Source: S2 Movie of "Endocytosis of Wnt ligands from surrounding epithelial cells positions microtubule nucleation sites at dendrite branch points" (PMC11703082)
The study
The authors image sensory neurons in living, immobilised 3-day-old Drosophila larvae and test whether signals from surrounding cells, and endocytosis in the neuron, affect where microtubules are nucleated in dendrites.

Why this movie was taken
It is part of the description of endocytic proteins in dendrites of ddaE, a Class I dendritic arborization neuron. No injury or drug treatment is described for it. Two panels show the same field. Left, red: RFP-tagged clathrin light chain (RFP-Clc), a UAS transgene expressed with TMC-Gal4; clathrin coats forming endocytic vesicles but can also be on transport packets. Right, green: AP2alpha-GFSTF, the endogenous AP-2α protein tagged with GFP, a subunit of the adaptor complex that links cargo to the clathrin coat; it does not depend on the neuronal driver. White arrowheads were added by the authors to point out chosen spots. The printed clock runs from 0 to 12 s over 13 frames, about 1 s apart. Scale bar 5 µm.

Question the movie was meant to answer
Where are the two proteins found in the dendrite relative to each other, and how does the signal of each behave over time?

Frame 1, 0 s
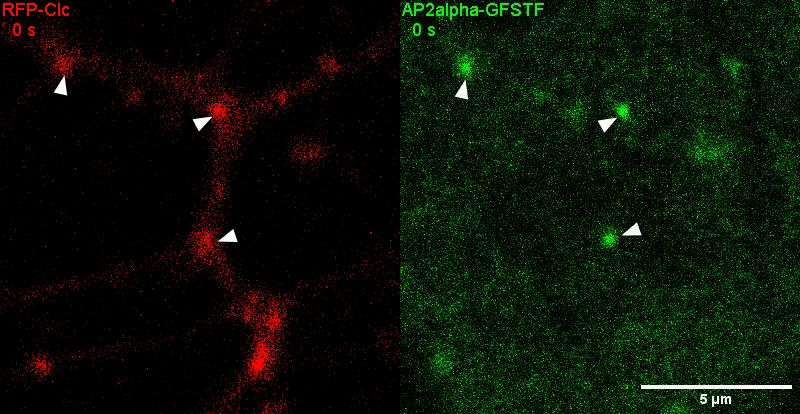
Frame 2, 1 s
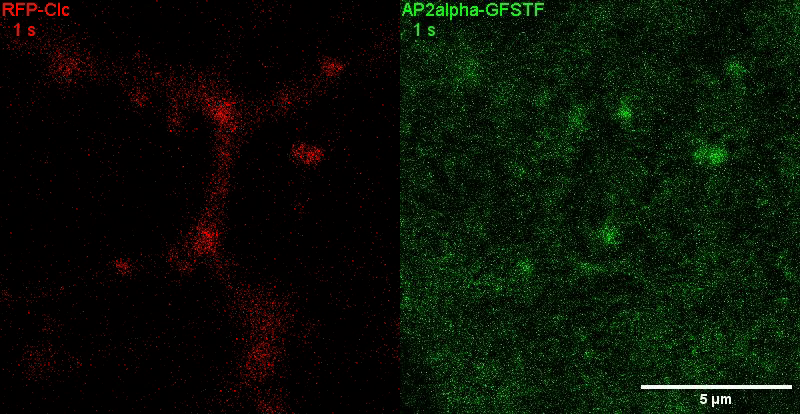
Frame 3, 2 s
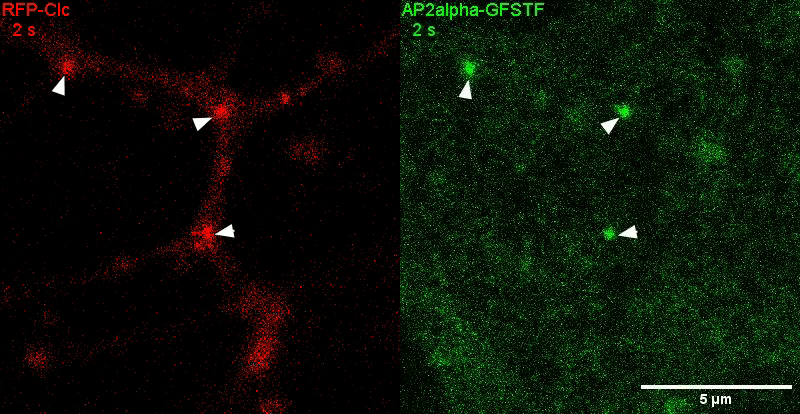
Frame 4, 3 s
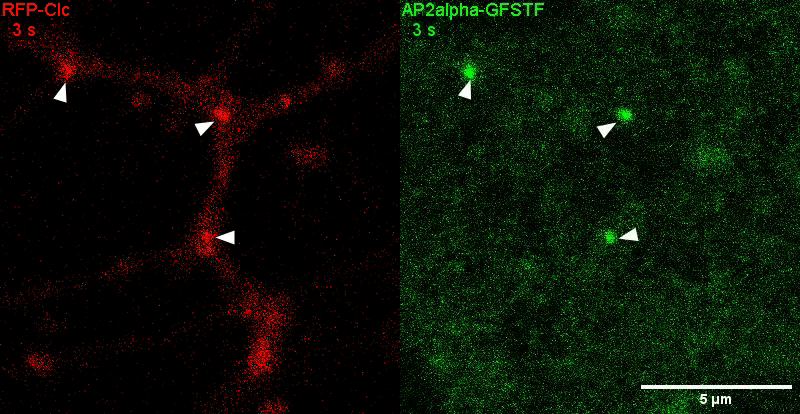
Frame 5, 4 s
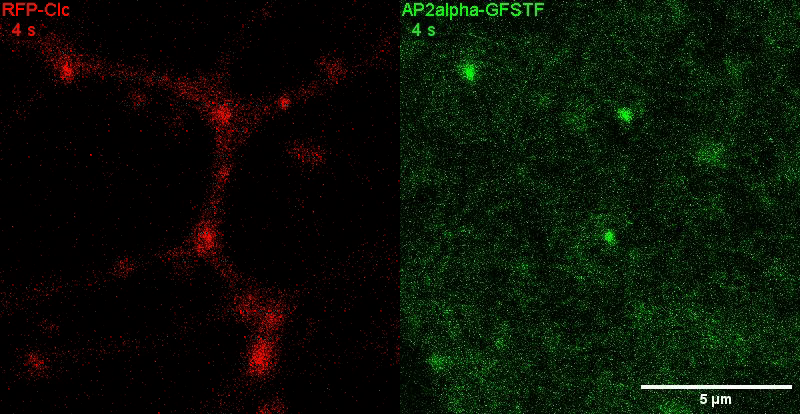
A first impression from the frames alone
Each of three probable branch points carries a single compact AP-2α focus that lasts the whole recording. Frames: each site has one AP-2α spot about 0.4 µm wide, close to the resolution limit, over a clathrin enrichment. None clearly travels, multiplies or disappears for good in 12 s, while the shaft between junctions has no comparable AP-2α spot. Clathrin is broader at the same places. Known: AP-2 binds PIP2 and cargo at the plasma membrane, and pits in cultured cells last about a minute, so 12 s of persistence alone is compatible with ordinary pits. Inference: one focus per junction, rather than scattered pits, suggests a local organiser that fixes a single uptake platform at a branch point. Such a platform could position other branch-point machinery, including endosomes or microtubule nucleation proteins. The arrowheaded sites were chosen by the authors, so enrichment is not established by this field alone.

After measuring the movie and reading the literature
Lasting endocytic spots sit at dendrite branch points
In one living fly sensory neuron, three of the four trunk branch points in view each hold one small, fixed spot of the endocytic adaptor AP-2 throughout a 12-second movie, a location the source paper already reports and counts.

Endocytic coats can be brief single pits or patches that stay in place. The first reader saw one lasting AP-2α spot at each of three probable branch points and inferred a local organiser.

The tests that would settle patch versus pit, namely minutes-long AP-2 imaging, AP-2 bleaching and super-resolution, cannot be run on these files. No other opened movie shows AP-2, and no organiser was manipulated.

The spots are real. Three of three arrowheaded sites, and three of four trunk junctions in view, carry one AP-2 focus, 0.3-0.5 µm wide, moving by only 0.02-0.04 µm. They are detected in all 13 frames, weakly at one site in frame 2, when the focus seems to shift. None of 313 tested shaft points has a comparable signal, and artificial spots at a third of natural brightness or less were recovered there.

Several measurements limit the claim. The lower trunk junction has strong clathrin but no AP-2 focus. Of the six strongest clathrin foci on the trunk and upper-right branch, only three carry AP-2, and one clathrin-only spot on a branch is itself fixed for the recording. Fainter AP-2 blobs on thin side branches may be out-of-focus foci. Clathrin in other movies forms several puncta at one junction: median 2-5 in five of five S5 junctions, and two of three arrowed S3 puncta, not all three, were detected in every frame.

The source paper already reports the finding with counts: AP-2 puncta at about 80% of branch points, most puncta at branch points, and most stationary clathrin puncta with AP-2. It reports clathrin puncta lasting 90 min, tests them with dynamin block and photobleaching, suggests membrane tension as a reason for the site and links it to Wnt signalling and nucleation. Stable endocytic zones at hippocampal spines and plaques in cultured cells are earlier relatives.

So the observation holds for these three sites, and a stable uptake site is supported mainly by the paper's clathrin data. An organiser that fixes a single platform is untested. What remains is a small lead: in nine of nine occupied junctions that I could read in the movie and Fig 4, there is one resolved AP-2 focus, with two of eleven junctions empty. These are chosen images, and one focus may contain several pits. Counting AP-2 foci per junction in z-stacks of many neurons would decide it.

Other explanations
1. A local organiser fixes one AP-2 platform per junction, about 10%. No test of an organiser exists here. For: occupied junctions show one resolved focus each, 3 of 3 in the movie, 4 of 4 in the Fig 4B zoom and 2 of 2 in Fig 4C by my reading. Against: 1 of 4 junctions here and 1 of 3 in Fig 4C have none; the paper gives about 80% occupancy; Clc is multiple at 5 of 5 S5 junctions; one focus can hide several pits below resolution.
2. Ordinary transient pits, about 8% for AP-2 taken alone. For: 12 s is shorter than a pit's life. Against: no rise and fall except the focus change in frame 2; related Clc puncta are reported to last 90 min.
3. More membrane or lower tension at wide junctions, without a specific organiser. As the sole account of the foci, about 5%: extra membrane predicts a broad rise, not 0.3-0.5 µm spots. As the reason for the site it is untested; the paper suggests it.
4. Bleed-through or autofluorescence, about 2%. Against: a bright Clc punctum with zero green, and AP-2 foci with a diffuse membrane marker.
Probabilities overlap, since 1 and 3 are possible causes of the best explanation.

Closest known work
PMC11703082 (source; opened, read in part) is nearest: same protein, neuron, sites and interpretation, with counts and the link to nucleation. Left as new: only the number of AP-2 foci per occupied junction.
PMC8813055 (opened, passages): stable endocytic zone in rat hippocampal spines; 68% of postsynaptic sites kept clathrin for 20 min, and β2-adaptin was persistent. Same idea of a fixed platform, at synapses in culture.
PMC2731173 (opened, passages): long-lived plaques versus short-lived pits, AP-2 in plaques; cultured non-neuronal cells.
PMC7067398 (opened, passages): Rab5 endosomes with Wnt proteins at ddaE branch points as nucleation sites; no AP-2 puncta in the passages returned.

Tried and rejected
Corrected from my first version: I had read Fig 4B as two AP-2 foci near one junction. Enlarged, the second focus sits at the base of a separate side branch, so it is a separate junction.
Bleed-through rejected. Drift at most about 3 px. Saturation negligible after arrowheads leave. Weak shaft detection rejected by injection. Arrowheads create false detections in frames 1, 3 and 4, so summary measures use frames 5-13. S4 automatic peak tracking discarded twice. S5 counts are threshold-dependent and include moving puncta.

